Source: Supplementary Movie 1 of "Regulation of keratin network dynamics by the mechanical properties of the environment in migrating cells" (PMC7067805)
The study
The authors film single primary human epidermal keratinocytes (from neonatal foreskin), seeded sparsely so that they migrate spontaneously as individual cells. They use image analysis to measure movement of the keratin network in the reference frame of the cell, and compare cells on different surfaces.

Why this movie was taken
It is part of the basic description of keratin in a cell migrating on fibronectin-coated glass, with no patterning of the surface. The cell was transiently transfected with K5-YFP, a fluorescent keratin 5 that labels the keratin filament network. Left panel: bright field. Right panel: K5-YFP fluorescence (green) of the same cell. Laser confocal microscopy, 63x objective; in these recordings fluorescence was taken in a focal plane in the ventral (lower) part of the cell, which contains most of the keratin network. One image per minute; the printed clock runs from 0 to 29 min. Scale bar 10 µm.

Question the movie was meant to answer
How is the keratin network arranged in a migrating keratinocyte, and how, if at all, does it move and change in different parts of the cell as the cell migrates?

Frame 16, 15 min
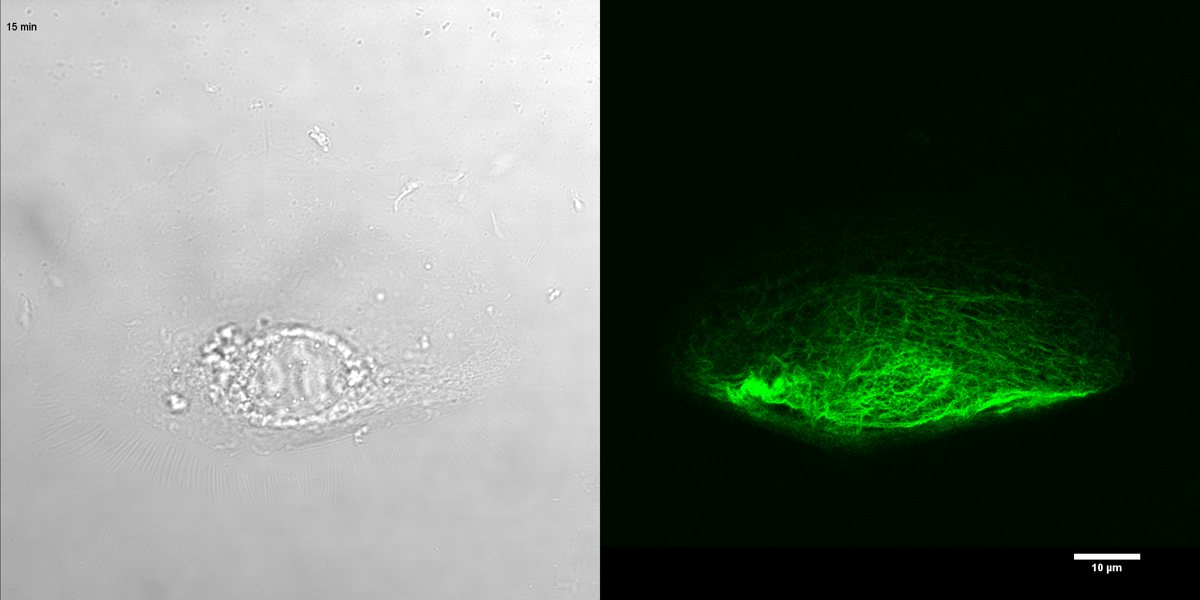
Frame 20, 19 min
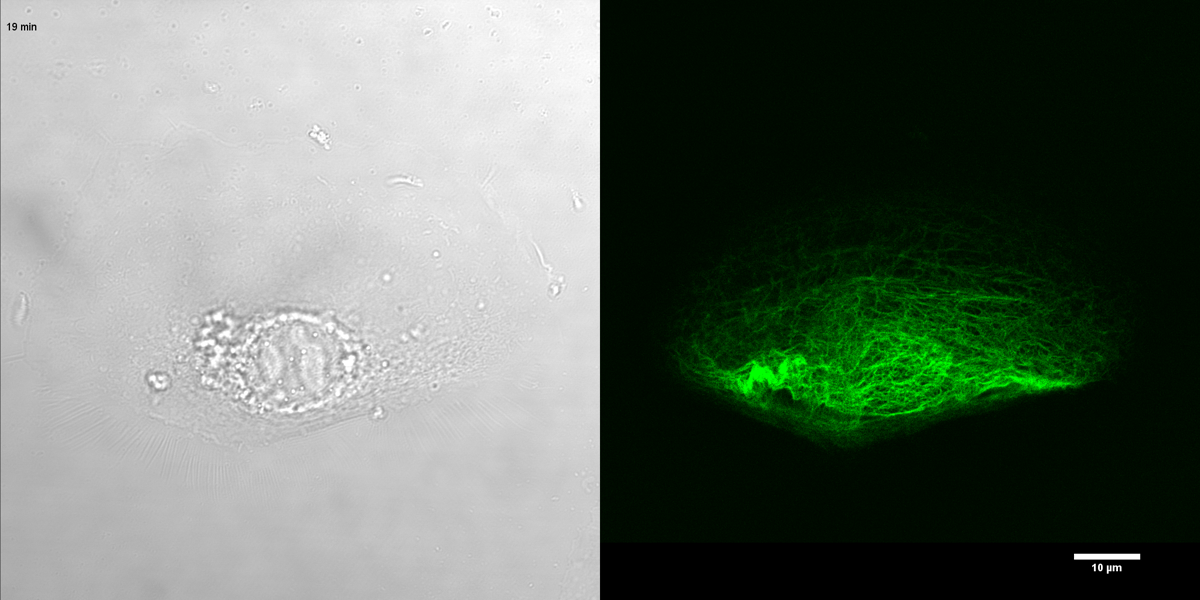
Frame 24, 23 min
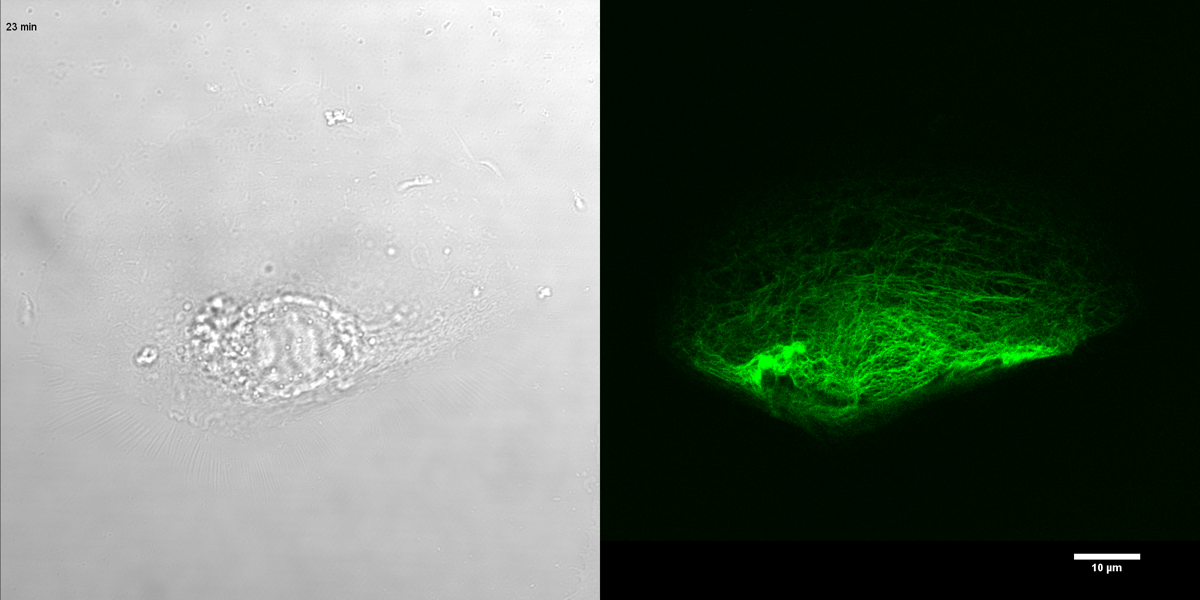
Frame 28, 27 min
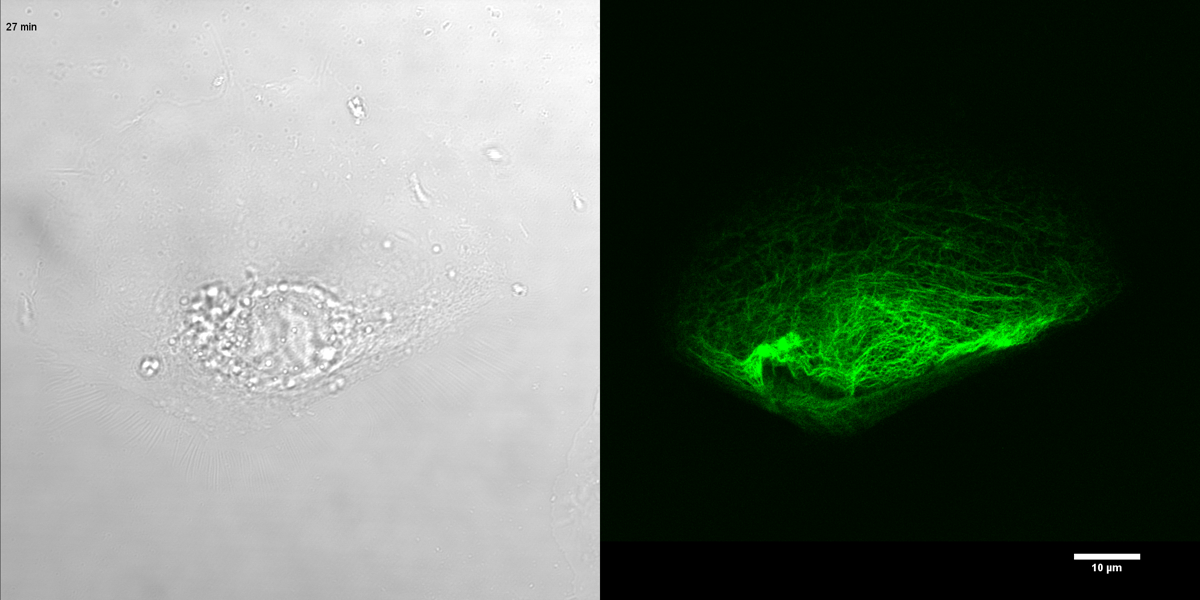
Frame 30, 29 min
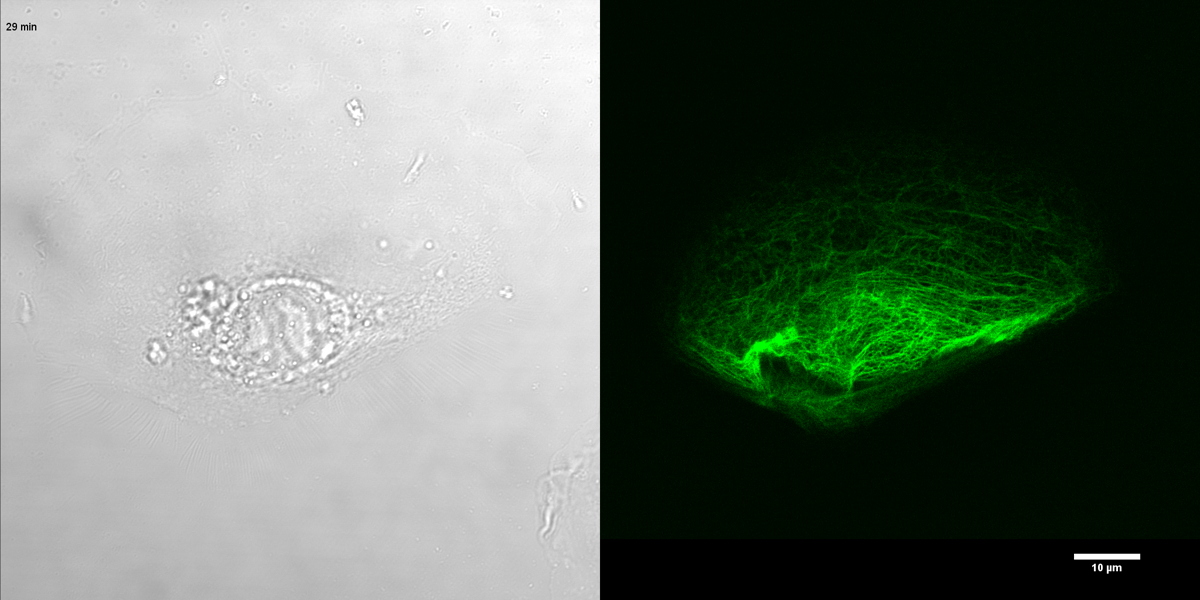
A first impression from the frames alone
A step in lamellar keratin density stays fixed over the glass, like a growth line, while sparser network appears ahead of it. Frames: from about 13 min the dense lamellar network ends in a transverse boundary lined by long filaments. This boundary barely moves over the glass to 29 min, while fainter arcs and loops appear progressively farther forward. Inference: the step may record where the network front stood during a burst of assembly or bundling, so front addition may be pulsed. Alternatively it may mark a past actin arc or an anchored adhesion row. The step becomes clear during a probable focal change, so its time of origin is uncertain, but its later fixed position is not explained by focus alone.

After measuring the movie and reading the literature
A keratin edge briefly stands still in one crawling cell
In one crawling skin cell, the edge of the dense keratin scaffold stayed almost still over the glass for about 15 minutes while thinner scaffold appeared ahead, but this mostly reflects a turning point between rearward drift at the front and forward dragging near the nucleus, and the edge faded as the gap filled.

A claim of bursts of keratin addition would need three things: the step to repeat, the front pause to be independent of focus, and a marker of its cause. Repetition was tested in Movie 3 and failed in 6 of 7 tests. Focus cannot be separated without z-stacks. No actin or adhesion label exists for this cell. So the growth-line idea remains an inference from one step in one cell.

The line itself is seen. Between frames 15 and 30 the dense lamellar keratin ends on a shallow arc 38 µm long. Seven of ten segments moved at no more than 0.27 px/min, while the cell's rear advanced about 8 µm. At frame 15 brightness rises 3.2-fold across 2.7 µm, above all 300 scrambled controls. At frame 18 it passes the 95th percentile but not the maximum; at frames 25 and 30 it passes neither, because the gap ahead fills.

The line is near a turning point of the whole network. Measured against the glass, keratin near the front drifts rearward, keratin near the nucleus is carried forward, and between them lies a zone of rest that travels with the cell. Material at the step drifted back about 1.4 µm, stopped near frame 19, then crept forward. Two clear legs were seen in 3 of 11 starting positions here, with five more too small to press, and in 6 of 9 in Movie 3. Slow keratin in front and faster forward keratin behind occur in all four movies, four cells in all. This agrees with the paper's rearward flow in the cell's frame, which scales with migration speed; the paper does not draw the glass-frame picture.

Why the density jumps here is untested. The material was at the visible keratin front in frames 5-10, when that front nearly stopped; the front then moved ahead at about 1.2 µm/min. But the focal plane rose in those frames, and a thin front would vanish and return. Tracked segments did not shift in a second focal change, frames 25-27, so focus does not explain position. Sweeping by actin, or temporary hemidesmosome attachment, remain possible. By eye, the 27 cells of Figure S4 show no comparable sharp step, though the images are small.

Nearest papers opened: the source; PMC7924876, attached keratin nucleation at leading-edge hemidesmosomes; PMC3459943, late entry of keratin into new lamellae. What is left as new is modest: the glass-frame turn-around, and one transient step. I score it as a new case of a known kind.

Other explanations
1. Focal plane. For: the step sharpens in frames 11-15 as focus returns; bright-field sharpness falls from frame 16 (7.4 to 4.9) and keratin brightness rises throughout. Against as cause of position: tracked bins do not shift in the second excursion, frames 25-27; in a check the automatic search picked the y=257 step in frames 23-26, so that call supports this only for frames 27-30 (y=284-289). Sole cause about 12%; cause of the apparent timing or burst about 50%.

2. Filaments swept together by actin flow. For: long transverse filaments line the edge and drift rearward before stopping. In Movie 4 front actin and keratin are both nearly still, which does not separate cause from company. No actin label here. About 35%.

3. Temporary anchorage at hemidesmosomes. For: keratin nucleates at and stays attached to new leading-edge hemidesmosomes (PMC7924876). Against: tracked material later creeps forward. No marker. About 30% as contributor.

4. Random texture in a gradient. Rejected for frame 15, marginal at frame 18, not rejected for frames 25 and 30.

5. Pulsed assembly. Not supported: one tested step in one cell, and no support from Movie 3. About 10%.

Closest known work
Nearest: PMC7067805 (source, opened). Same movie and same rearward flow in the cell frame. Left as new: the glass-frame view (front keratin nearly at rest, then pulled forward), and one transient density step.

PMC7924876 (opened): in migrating HaCaT cells keratin nucleates at new leading-edge hemidesmosomes, stays attached, then joins the older network. Same: front addition anchored to substrate. Differs: no standing step; scratch wound, laminin-332 matrix.

PMC3459943 (opened by passages): in EGF-treated MKN1 cells new lamellae lack keratin while the older lamella has it, and the keratin network extends last. Same: keratin front lags protrusion. Differs: no lasting line.

PMC4379186 (abstract opening only): models of keratin turnover and transport. The paper's reference 29 in PMC7924876, on adhesion assembly and disassembly in migrating primary keratinocytes, was not found or read.

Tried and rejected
Repeated stationary steps in Movie 3: withdrawn; of 7 tests only frame 5, x=440 (2.96; 95%/max 2.81/3.09) passed the 95th percentile, and at x about 282 all three were below the null median. 'Every line reverses': withdrawn; clear two-leg reversal in 3 of 11 starts in Movie 1 and 6 of 9 in Movie 3. Permanently fixed line: rejected. Stage drift: rejected. Noise alone: rejected for frame 15 only with full margin. Bright-field edge: too faint in single columns, approximate in frame differences. Lateral extent failed because bright field entered the crop; saturated bright-field view not used; front threshold 1.5 too noisy. Displacement control: 3.4 px synthetic shift read as 3.39.

